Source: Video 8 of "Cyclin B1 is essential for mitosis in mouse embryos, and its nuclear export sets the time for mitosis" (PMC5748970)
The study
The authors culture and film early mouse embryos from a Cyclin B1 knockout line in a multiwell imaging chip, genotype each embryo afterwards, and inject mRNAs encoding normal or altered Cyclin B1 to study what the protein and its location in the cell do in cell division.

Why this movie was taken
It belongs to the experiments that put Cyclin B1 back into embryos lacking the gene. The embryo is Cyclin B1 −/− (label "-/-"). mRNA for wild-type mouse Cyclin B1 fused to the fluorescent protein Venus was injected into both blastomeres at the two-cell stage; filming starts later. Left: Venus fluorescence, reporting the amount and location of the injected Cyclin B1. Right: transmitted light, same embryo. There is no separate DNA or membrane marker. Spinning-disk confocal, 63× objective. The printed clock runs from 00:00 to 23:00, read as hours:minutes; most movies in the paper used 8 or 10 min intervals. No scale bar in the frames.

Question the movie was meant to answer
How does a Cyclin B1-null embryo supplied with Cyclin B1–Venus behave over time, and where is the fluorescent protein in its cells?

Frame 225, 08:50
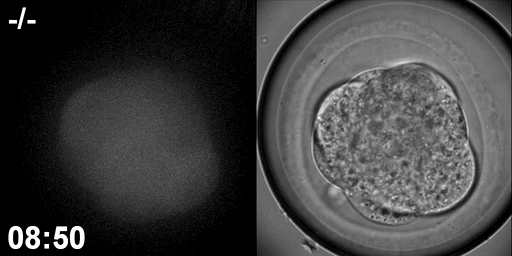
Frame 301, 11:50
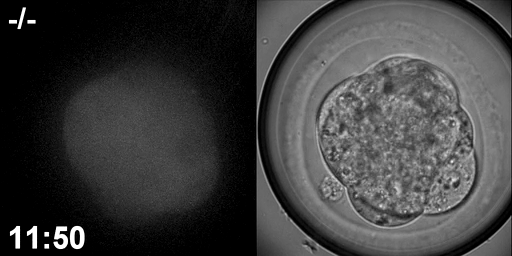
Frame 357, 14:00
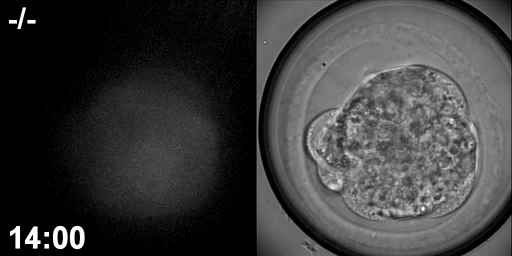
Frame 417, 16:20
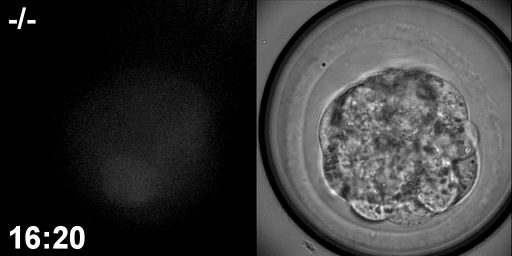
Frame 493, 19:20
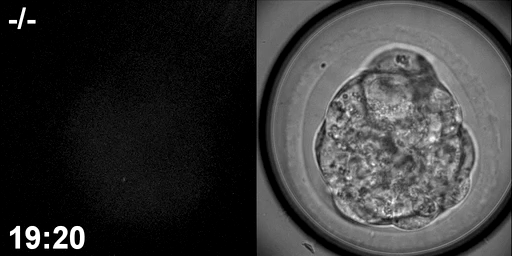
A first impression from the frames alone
Cells appear to enter mitosis with a much smaller supply of Cyclin B1–Venus than in the first round. Seen: cytoplasmic Venus before the second-round entries is a small fraction of its level at 00:00–01:20 (about a third or lower in the earlier notes), yet nuclear import, dispersal and cell-specific loss recur. Established: uninjected nulls are reported to stop in G2 around the four-cell stage. Inference: the initial dose may far exceed the threshold, smaller cells may need less, or cyclin B2 or A2 may help once cells have passed the early cleavages. Depth, bleaching and out-of-focus light prevent a true concentration estimate.

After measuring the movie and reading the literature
Second division round runs on less Cyclin B1
In one mouse embryo that depends on injected Cyclin B1, cells divide a second time from roughly 40% of the first-round signal, which fits the paper's own finding that about a tenth of the tested range is enough.

What could not be tested comes first: this movie has no DNA marker and no calibration, so neither true Cyclin B1 concentration nor the cause of the change can be established from it.

Cells lacking Cyclin B1 stop before mitosis at about the four-cell stage. Here such an embryo, given Cyclin B1–Venus, goes through two rounds of division, and the second starts from a dimmer signal. All 5 of 5 second-round sites measured start below all 4 of 4 first-round sites. Median level is 0.47 and median drop 0.41 of the first round; the whole embryo gives 0.40. 'A third or lower' fits 2 of the 5. Allowing for smaller cells the concentration may be nearer half, by inference. These are sites in one embryo with overlapping cells. Bleaching is not the cause: loss is cell by cell and the signal then climbs from 52 to 66.

Cells round up and cleave in transmitted light. In Video 9, with the same protein, one nucleus at 0.45 of its first level gains Venus, loses PCNA and then loses Venus; two others were not shown to enter. In Video 10, a nuclear mutant, 5 of 6 nuclei condense, from 21–40 grey levels in frame 89 against 175–186 in round one. The uninjected half of Video 9 and the null in Video 1 do not progress. So the reader's DNA-based refutation fails in a sister movie, while the depth-corrected one is untested.

The source paper already gives the likely reason. Null blastomeres entered mitosis over a tenfold range of Cyclin B1, with a threshold near a tenth of it (Fig. 4A). A 2.5-fold fall fits inside that range. Injected protein is close to the normal level (Fig. S4), so the first supply need not be abnormally high. Double nulls do not arrest earlier (Fig. S3), which disfavours Cyclin B2, though not specifically at this round. Human cells give a similar low-requirement result (PMC3851588).

One result fits less well. The last two nuclei to condense in Video 10 do so at displayed Venus of about 0–5. Clipped blacks and a mutant protein mean this cannot be read as a lower threshold, but it leaves that possibility, or help from another cyclin, open.

What remains new is only a side-by-side comparison of two rounds in one embryo. The finding is an ordinary illustration of a published result.

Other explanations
1. Display or optics only (thin cells, out-of-focus light, clipping, bleaching): about 7% as sole cause. FOR: clipped background, unknown gamma, overlap. AGAINST: integrated signal, local drops and 3 of 3 embryos fall; the signal rises between rounds; size explains about 20%.
2. The threshold falls with stage or cell size: about 10% as a contributor. FOR: last two Video 10 nuclei enter at about 0–5 grey levels. AGAINST: clipped display, mutant protein; no calibrated non-entering cells at round 2; not needed for Video 8.
3. Cyclin B2 or A2 helps later: about 5%. FOR: human cells can enter mitosis without Cyclin B (PMC7265243); same two Video 10 nuclei. AGAINST: B1/B2 double nulls (n = 15) do not arrest earlier (Fig. S3); authors argue against A2 and B2; uninjected cells stay arrested. None of these tests round 2 in rescued cells.
4. Nuclear patches are not mitoses: under 3%. AGAINST: cleavage in Video 8, PCNA loss in 1 Video 9 nucleus, condensation in 5 of 6 Video 10 nuclei. No DNA marker in Video 8 itself.

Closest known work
Nearest: PMC5748970 (the source; opened): same embryos; states and plots that small amounts suffice. It pools cells; what is left is only the side-by-side comparison of two rounds in the same embryo.
PMC3851588 (passages opened): HeLa cells depleted of B cyclins are mostly rescued at relatively low Cyclin B–EGFP; over-expression does not change G2 or M times. Same idea, human cells and populations.
PMC7265243 (passages opened): human cells without Cyclin B can enter mitosis; it notes embryos rely more on Cyclin B.
PMC6416240 (abstract opening only): oocytes hold Cyclin B1 in excess of CDK1; concerns its destruction in meiosis.

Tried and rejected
Automatic nuclear spot tracking often locked onto debris or the embryo edge; its ratios were not used. Fixed sites were chosen by eye from a check. Frame 1 rejected as reference (saturated). Order of entry against level within round 2 could not be tested in Video 8 (overlap). Threshold segmentation of Video 10 merged nuclei, so peaks were measured instead. Count of all cells completing round 2 in Video 8 or 9 was not possible.

